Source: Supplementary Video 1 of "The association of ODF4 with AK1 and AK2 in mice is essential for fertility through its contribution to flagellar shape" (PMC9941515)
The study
The authors delete the Odf4 gene in mice and compare sperm from these males with sperm from normal males, looking at tail (flagellum) shape, swimming, energy molecules and fertility. ODF4 belongs to the outer dense fibers, which run along the inside of the flagellum. The flagellum has a proximal part, the midpiece, next to the head, and a distal part, the principal piece.

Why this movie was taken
It is the normal control, labelled Odf4+/+ in the frame, for a matching movie of Odf4-/- sperm. Live mouse sperm are filmed in a single grayscale transmitted-light view, with no fluorescent marker. The sperm are probably fresh from the cauda epididymis, but the caption does not say so. Nor does it state the medium, capacitation state, frame interval or magnification. There is no printed clock or scale bar. The paper does not identify the dark curved area along the bottom.

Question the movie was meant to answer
How do sperm with intact Odf4 move, in which direction do they travel, and how does each part of the flagellum behave?

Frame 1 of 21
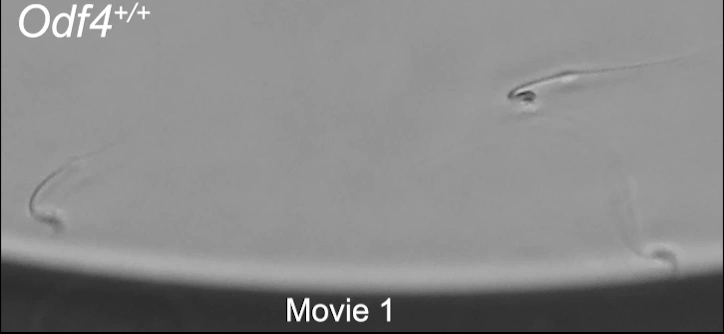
Three sperm from a normal male are in view, each a head driven by one long flagellum, and at least one is visibly beating. From other work, dynein motors slide the microtubule doublets of the axoneme past one another, and regulated sliding becomes bends that travel from the head toward the tail tip and push the cell head-first. Outer dense fibers, including ODF4, flank the axoneme through the midpiece and much of the principal piece, adding stiffness and probably helping to transmit force. The midpiece also carries the mitochondrial sheath, while glycolysis in the principal piece supplies much of the ATP. This control shows how these parts move with Odf4 intact, as the baseline for the knockout.

At this instant the left cell's flagellum bends sharply near the head, then sweeps into a broad arc toward a thin distal end. The lower-right cell's tail is smeared into a fan, so it was probably swinging during the exposure. The faint parallel trace beside the left flagellum is more like an optical double image and says nothing about its beat. The upper-right cell also curves tightly behind its head, with a much straighter tail beyond. These proximal curves could be a phase of the beat or fixed bends; only whether they reverse can decide. One frame cannot give swimming direction.

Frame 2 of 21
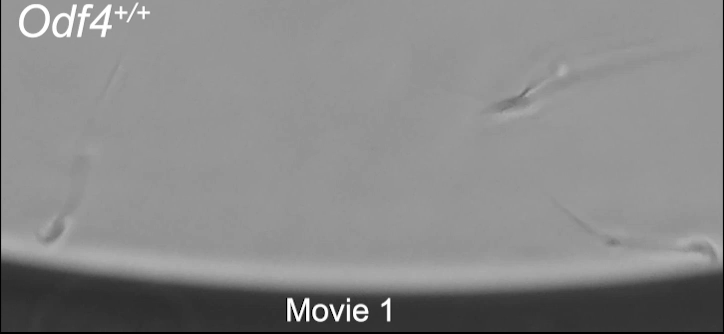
The flagella of all three sperm have changed shape, so the tight proximal curves in the left and upper-right cells were not rigid bends. Dynein-driven sliding has probably switched sides of the axoneme, letting each bend relax or pass down the tail. The upper-right cell has opened the hook behind its head: the head now points away from the tail instead of being folded back beside it. Most of its shift therefore probably reflects this swing of the head and neck, not yet net travel. The left cell's broad arc has straightened while its head stays almost in place, and blur along its flagellum fits fast movement or rolling out of focus.

The lower-right cell gives the first sign of direction: its head and neck have moved about one head length away from the trailing tail, consistent with head-first swimming. The dark spot where its tail changes angle, about two head lengths behind the neck, could be a cytoplasmic droplet or a bend seen end-on. With the interval unknown, beat frequency cannot be read.

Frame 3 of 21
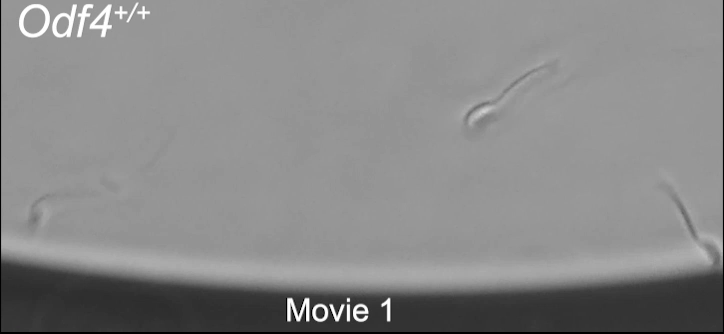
The flagella keep beating, and each cell uses that beat differently. The upper-right sperm has rolled or tilted: its thin, spindle-like head now shows a curved profile, pointing away from the trailing tail. The head lies about one head length farther forward, which fits head-first movement, but the sharp tail segment ends almost where the bright spot was. Much of the gain could therefore be a tilted cell levelling out.

The left sperm has rebuilt the sharp bend behind its head while the head shifted sideways by about two-thirds of a head length, so the proximal flagellum bends repeatedly without carrying this cell head-first; if the head is attached, the hold is loose. The lower-right sperm has swung its proximal tail steeply and turned its head down against the dark border. Its neck has still moved forward by less than half a head length, so its advance continues, only more slowly.

The sharp proximal segments are probably midpieces, with the thinner principal pieces fading out of focus. The lower-right cell's dark spot is no longer distinct, leaving droplet versus bend unresolved.

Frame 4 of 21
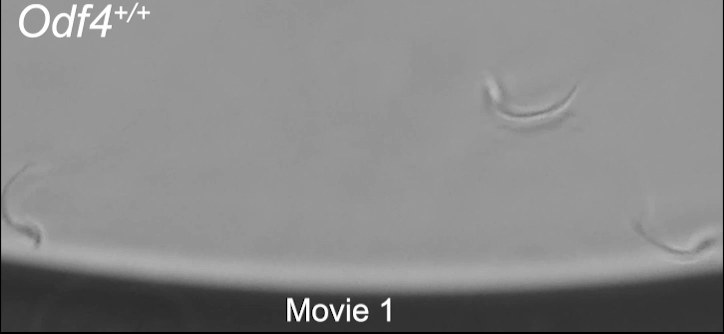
The three sperm are bending their proximal flagella strongly, and the beat mostly swings their heads rather than carrying the cells forward. The upper-right sperm's nearly straight proximal tail has become a deep, smooth arc, turning its head sideways and slightly back toward the tail. Its earlier gain therefore reads better as beat or tilt than as travel. The lower-right sperm has reversed the curvature just behind its head, direct evidence that this region bends both ways, while the head stays near the border.

In the left sperm, the main curve now lies farther from the head, with an opposite curve at the neck. This fits a bend moving tailward as dyneins on the opposing side start the next, though sparse sampling could hide whole beats. The smooth arcs suggest a midpiece that is stiff yet flexible, as expected with intact outer dense fibers; ODF4's own contribution needs the knockout comparison. The distal principal pieces remain too faint to judge.

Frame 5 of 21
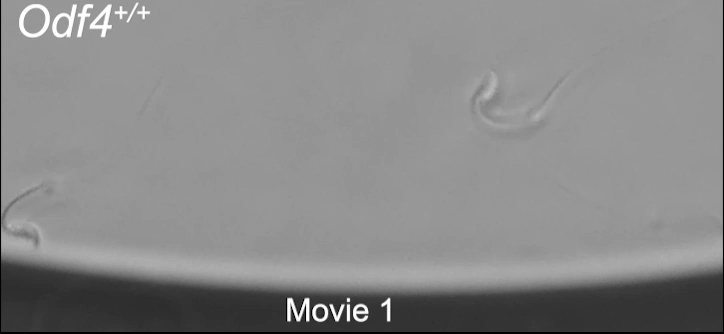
The lower-right sperm is swimming out of the field head-first. A faint smudge, in the place of its earlier dark spot, has moved more than one head length toward the nearby field edge since the tail last lay at this angle, three frames ago. The out-of-focus proximal flagellum runs from the smudge to the edge and a thin distal tail trails behind, so the head should now lie just outside the view.

The other two sperm bend more tightly with little head displacement. The upper-right cell has curled its proximal flagellum closer around the neck, while the tail beyond straightens and continues as a faint distal line. Dynein sliding is therefore probably still building curvature proximally as the region behind unbends. The left cell has sharpened its main bend and swung the outer part of the flagellum toward its head, which has not moved since the previous frame. Yet this pose repeats that of the first frame, with head and bend together shifted by most of a head length, so any tether is loose. A detached-looking thin line beyond it could be its principal piece crossing the focal plane, or another sperm's tail.

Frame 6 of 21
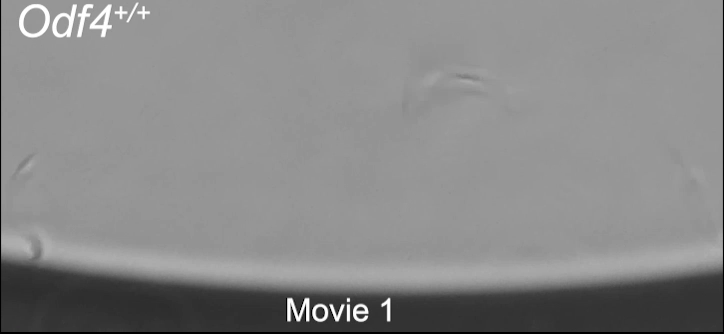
The upper-right sperm has reversed its bend and probably gained ground. Its visible flagellum now arches the opposite way from the deep curl of the previous frame, so dyneins on the opposing side of the axoneme have probably taken over. The whole arc also lies farther along on the side where the head was, by more than the earlier head swings. This favours head-first travel, although the head is too blurred to locate confidently. Only the middle of the arc is sharp, so the beat or body roll probably carries both ends out of focus.

The left sperm's head, now a crescent, stays beside the dark border but has turned, consistent with pivoting around a tether. Its flagellum has lost the continuous hooked outline; only a short segment remains sharp, suggesting that the rest bends out of plane or beyond the field edge.

The lower-right sperm has swung its tail steeply again. The faint trace at its edge of the field slopes as its midpiece did three frames ago but lies nearly one head length farther along, so this is probably the same cell, still beating as it leaves.

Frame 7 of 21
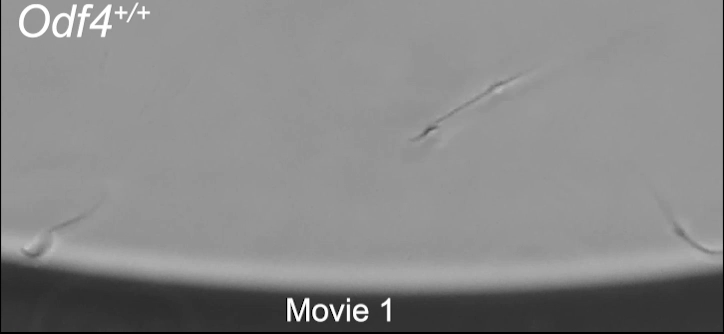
The upper-right sperm has unbent its proximal flagellum, so the strong arch of the previous frame was a passing phase of the beat. Opposing dynein-driven sliding is probably near balance here, helped by elastic recoil of the outer dense fibers. The head now lies in line with an almost straight tail, but no farther forward than the arch's leading end, so this interval shows realignment rather than clear travel.

About two head lengths behind the head, the flagellum has a small kink and thickening, roughly where a mouse midpiece meets the principal piece. The lower-right tail has a similar dark node, so a junction or cytoplasmic droplet is now likelier than a bend seen end-on.

That lower-right flagellum curves out past the field edge in the same upward-concave shape it had three frames ago, with the node about one head length farther along. Its head is therefore outside the field, and the trailing tail shows that it swam out head-first. The left sperm has swung its tail to the opposite side while its hooked head region stays by the border, supporting a loose tether.

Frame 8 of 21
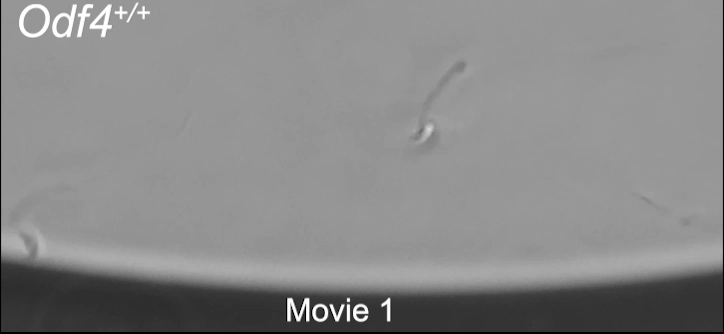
The upper-right sperm has rolled or tilted about its head and begun bending again, without gaining ground. Its head, a thin profile before, is now a bright crescent in almost the same place, while the proximal flagellum has swung to one side in a shallow curve. In other work, a free-swimming mouse sperm head brightens when its flat face turns upright during a roll attempted on each beat (PMC4354980). That flagellum looks broad and soft because it has left focus, so part of the apparent swing is probably three-dimensional. It ends in a dark knob about as far from the head as the earlier kink. This supports a midpiece-principal piece junction or a retained droplet there, though a tail turning end-on could look similar; the principal piece beyond has disappeared from view.

The lower-right cell's dark node has moved little since the previous frame while the tail beyond it swung to a shallower angle. Against the same pose three frames ago, however, the node lies most of a head length nearer the edge, so beating still carries the cell forward. The left sperm has turned its head beside the border and thrown its tail into a faint, out-of-focus arc, again consistent with pivoting on a loose tether.

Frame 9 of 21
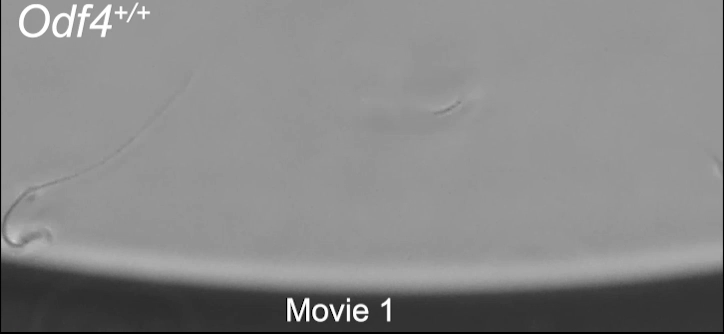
The left sperm has brought almost its whole flagellum into focus, showing its two parts bending differently at once. Its midpiece curls into a deep C behind the hooked head, while the thinner principal piece beyond makes a shallow curve in the opposite sense. Dynein activity is therefore probably favouring opposing sides of the axoneme along the tail, as expected if a bend has moved distally and the next is forming. The change in thickness and angle lies about two head lengths behind the head, fitting the midpiece-principal piece junction. A small dark body beside it favours a cytoplasmic droplet, though it could be debris.

The long tail also supports the earlier detached thin line being this cell's principal piece. The head has turned but stays near the border, so it still seems loosely held.

The upper-right sperm shows only a short sharp segment amid blur, probably after rolling or bending out of plane. At the field edge, a short steep trace repeats the tilt the lower-right cell's tail had three and six frames ago, but farther out. It is probably that cell, still beating and still moving away.

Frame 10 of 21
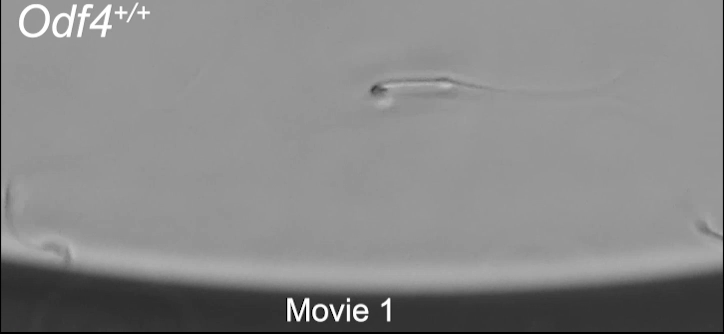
The sperm formerly at upper right has straightened its midpiece and come back into focus, with its head leading toward the middle of the field and its tail trailing behind. The midpiece is nearly straight behind a head tucked down at the neck, almost the pose of the first frame, but about four head lengths farther along. Comparing matching poses removes most of the head swing, so this is net head-first travel, though rolling obscured part of the path.

The thick midpiece angles into a thinner, gently curved principal piece about two head lengths back. This step in thickness supports a midpiece-principal piece junction there. The two parts differ in stiffness, probably because the mitochondrial sheath and thicker outer dense fibers reinforce the midpiece, so bending is concentrated at the neck and near the junction at this phase.

The left sperm has opened its deep C and turned its head into the border, with the head about half a head length farther along the edge; a firm tether looks less likely. The lower-right cell's dark node is back at the field edge in the pose of three frames ago, more than half a head length farther out, so it keeps travelling away.

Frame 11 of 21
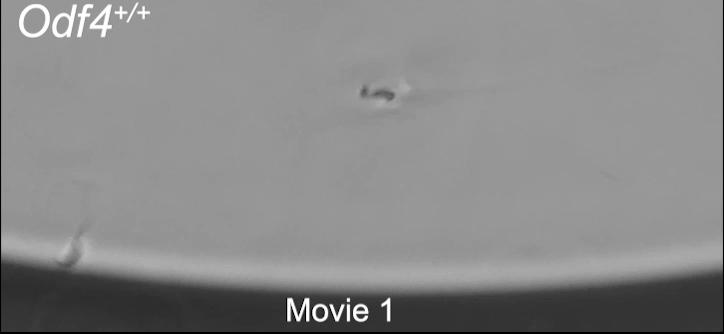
The central sperm has probably rolled about its long axis while holding its place. Its head, a small bright-and-dark profile before, now shows a dark, wavy outline with a small upturned tip, perhaps the hooked face of a mouse sperm head turned side-on. The head has shifted by less than about one length, so this interval adds little evidence of travel. The straight midpiece has dissolved into a faint streak trailing behind, so the flagellum has probably bent out of the focal plane as the three-dimensional beat turned the cell. Its waveform cannot be read here.

The left sperm has swung its proximal flagellum from lying along the border to pointing steeply away from it, while the head turned at the edge. Dynein-driven bending against a held head would produce this pivot. But the same pose four frames ago lay nearly one head length back along the border, so the head slides between pivots.

The node at the right edge has disappeared, and only a faint bit of thin tail remains inside the field, as expected if that cell's midpiece has now left the view or the focal plane.

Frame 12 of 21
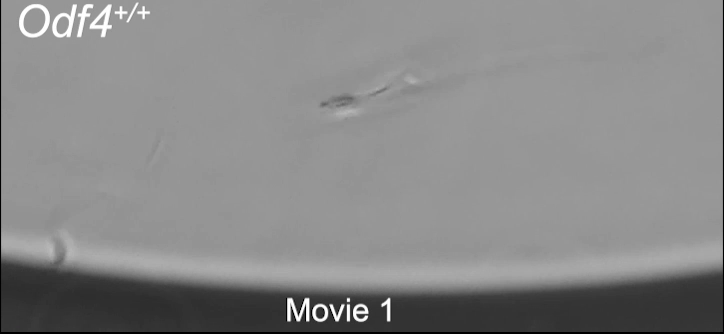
The central sperm is swimming head-first, and here the step is visible within a single interval. Its head now lies a little more than one head length ahead of its last position, with the pointed end leading and the flagellum streaming behind in line, as expected when dynein-driven bends travel tailward and push the cell forward. Some of the gain may still be the cell levelling out: a bright patch just behind the head before is now about two head lengths back, yet has hardly moved. A similar pose, with a bright patch at the same place on the tail, appeared in the second frame more than four head lengths back, so the patch may be a recurring out-of-focus bend at the midpiece-principal piece junction.

The midpiece is partly sharp and gently curved, while the principal piece extends as a long, faint, shallow trace, so no strong bend is visible at this phase.

The left sperm's head has turned into a thin crescent, as it did six frames ago, but about two-thirds of a head length farther along the border, so any tether allows play. A short isolated line farther out is probably its principal piece crossing the focal plane.

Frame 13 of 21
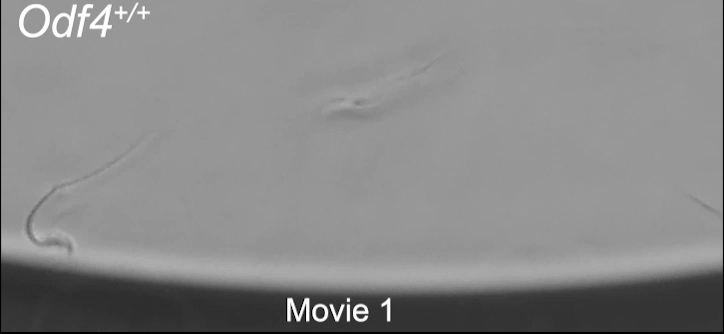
The left sperm has brought nearly its whole flagellum back into focus, and again its two parts bend in opposite directions. The midpiece makes a deep C behind the head, then the tail angles at a small kink about two head lengths back into a thinner, gently counter-curved principal piece. This repeats the arrangement seen four frames earlier, so it is probably a recurring phase of the beat. The midpiece bends away from the side of the head hook and the principal piece bends back toward it, which is also the average shape of head-tethered mouse sperm (PMC8159377); a standing bias in the tail may therefore add to the travelling bend. The repeated position of the kink and step in thickness strengthens the case for the midpiece-principal piece junction. The outer tail now runs close to the earlier isolated line, supporting its identity as this cell's principal piece. Since that earlier C, head, bend and kink have moved together about two-thirds of a head length along the border, so the cell is loosely held or merely confined there.

The central sperm gained no clear ground. Its head blurred in place and its faint tail lies more steeply, probably through rolling or tilting out of focus; the bright patch behind the head has vanished, so it was not a stable landmark.

A thin tail segment at the right edge is probably the departing lower-right cell's principal piece.

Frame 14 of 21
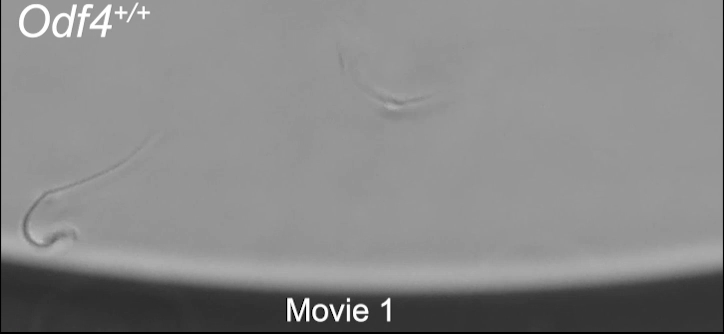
The central sperm has thrown its midpiece into a broad bend, so the nearly straight form of the last few frames was a passing phase of the beat. Dyneins on one side of the axoneme have probably built this curve, swinging the front of the cell sharply sideways. A small dark streak at the leading end is probably the head seen edge-on after rolling, although the connection to it is faint. The head has turned rather than advanced along its previous path. The sharpest angle lies two to three head lengths behind the streak, fitting bending near the midpiece-principal piece junction; the tail beyond soon leaves focus.

The left sperm keeps its opposing curves and kink, but its C has tightened near the neck and its head has turned up, just clear of the dark border. Direct sticking to that border now looks less likely, though attachment to the chamber surface remains possible. The similar shape could mean slow bending or sampling near the same beat phase.

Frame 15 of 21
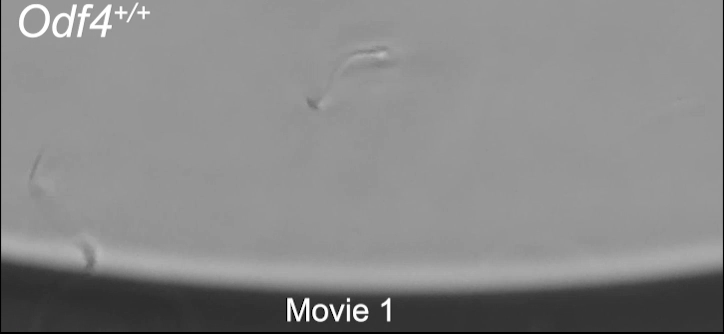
The central sperm has reversed the bend in its midpiece, swinging its head across to the opposite side of the path. The curve behind the head now arches the other way, and the probable head, a small dark point, has crossed about two head lengths. Dyneins on the opposing side of the axoneme have probably taken over, giving the alternating strokes that let sideways swings average into forward travel. A half-roll of a still-bent cell could produce the same mirror image. The head also lies about one head length farther along the overall direction of travel, but this could be part of the swing. The principal piece has left focus.

The left sperm has probably opened its deep C: head and outer tail are farther apart, joined only by a faint blur, and one short distal segment stays sharp. Its head, now a crescent, is back against the border, so the attachment has play or the cell is merely confined there. The recurring C is therefore a transient bend, not a fixed shape.

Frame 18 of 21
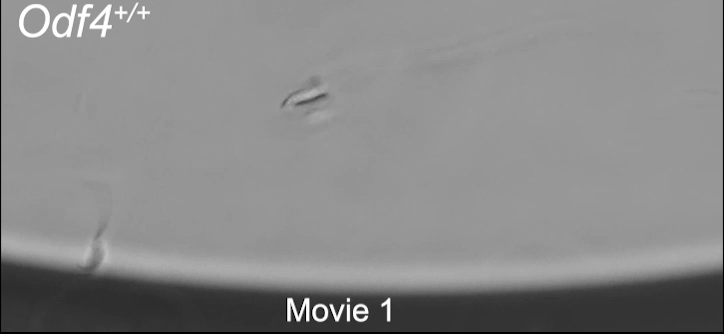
The central sperm has straightened its flagellum and then rolled, with only a small forward gain. The strong midpiece bend first relaxed into an almost straight tail behind the head. A shallow kink then formed close behind the head, probably as dynein sliding began a new bend, before the flagellum left focus as a faint trailing streak. Meanwhile the head widened from a small dark point to a long profile with a curved, hook-like tip, as expected if the cell turned its flat side toward view. The tip advanced about half a head length but the rear barely moved, so most of that gain is rotation. Because the head stayed near its earlier position once the tail realigned, the advance noted previously was probably partly real travel.

The left sperm swung its proximal flagellum to one side, across, and back while its head turned at the border. This supports repeated alternating bends around a held head, although rolling could contribute.

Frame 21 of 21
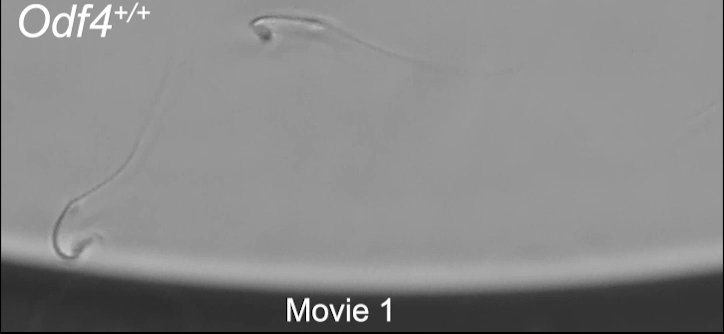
The left sperm has rebuilt its deep midpiece C with its head at the border. Its proximal flagellum first swung aside, then curled and tightened as the head turned upward. The principal piece beyond the kink again counter-curves, so dyneins are probably favouring opposite sides of the axoneme in the two regions. The same shape seven frames earlier lay about three-quarters of a head length back along the border, so the recurring beat phase returns in a cell that slides slowly. A small dark body beside the kink, also seen earlier, travels with it, which strengthens the case for a retained cytoplasmic droplet at the midpiece-principal piece junction.

The central sperm has swung its front end sharply to one side, passing through a bright-headed and then poorly focused, probably rolling phase. A tight bend near the neck now folds the probable head back beneath a nearly straight midpiece, while the thinner principal piece trails in a shallow curve. The distal tail shifted the opposite way, so much of the movement is probably yaw, with about one head length of forward gain at most since the flagellum last left focus. Against the matching tucked-head pose eleven frames ago, however, the cell lies more than three head lengths farther along. Its head-first progress survives its side-to-side swings and rolls.

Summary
Normal sperm swim by bending a two-part flagellum. From other work, dyneins slide axonemal microtubules, while outer dense fibers stiffen the tail; the movie shows only the resulting movement. Times are frame numbers because the interval is unknown.

The upper-right sperm crossed the field head-first, about seven head lengths in 20 frames. It opened its neck fold and curled to the opposite side (frames 1-5), reversed, straightened and rolled (6-9), then ran through a similar series of shapes again (10-21). Matching shapes about ten frames apart lay three to five head lengths farther on, so the gain is travel and not head swing. Its head brightened in frames 8 and 19, probably during rolls.

The lower-right sperm left the field head-first in the opposite direction. Its tail repeated three poses in turn, and the dark node on it moved about two and a half head lengths toward the edge (frames 2-10).

The left sperm repeatedly formed a deep midpiece C with a counter-curved principal piece (clearest in frames 9, 13 and 21). After an early shift the other way, it slid about two head lengths along the border, so it is loosely held or confined there, not fixed.

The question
The movie answers direction well for two cells: both travelled head-first with the tail trailing, and their opposite headings argue against simple fluid drift. The head swung from side to side on the way (frames 14-15). The midpiece was flexible, changing from strongly curved to nearly straight and back (frames 4-7, 10, 14-16). The principal piece, when visible, formed shallower curves, often opposite to the midpiece (frames 9, 13 and 21). Focus loss, rolling and the unknown interval prevent measurement of beat frequency, speed or wave propagation, and whole beats could be hidden between frames. Three cells cannot represent the population, and ODF4's role requires the knockout comparison.

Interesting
1. The left cell's deep C always opens away from the head hook, with the principal piece curving back (for example frames 9, 13, 14 and 21). Tethered mouse sperm have this average shape (PMC8159377), so an asymmetric beat is likely, though sampling near one phase could exaggerate it. Confidence is moderate. High-speed imaging, scoring bends against the hook with calcium varied, would test it.

2. The left cell shifts slowly along the border while beating strongly. Mouse sperm often attach loosely at the base of the head (PMC4354980), but following a boundary or drifting with fluid would look similar. The shift is fairly certain, the cause is not. Tracking many cells beside passive beads, near and far from edges and on non-stick surfaces, would separate these.

3. A kink or node recurs about two head lengths behind the head in all three cells, sometimes with a small dark body. It probably marks the midpiece-principal piece junction, where stiffness changes. The body is probably a cytoplasmic droplet: droplets migrate to the annulus (PMC4554921), most caudal mouse sperm carry one (PMC3796460), and another normal-control movie from this study shows a dark body on the flagellum that moves with it. Confidence is moderate for both. A live mitochondrial dye, annulus (SEPT4) staining of fixed sperm and higher-resolution imaging would test them.

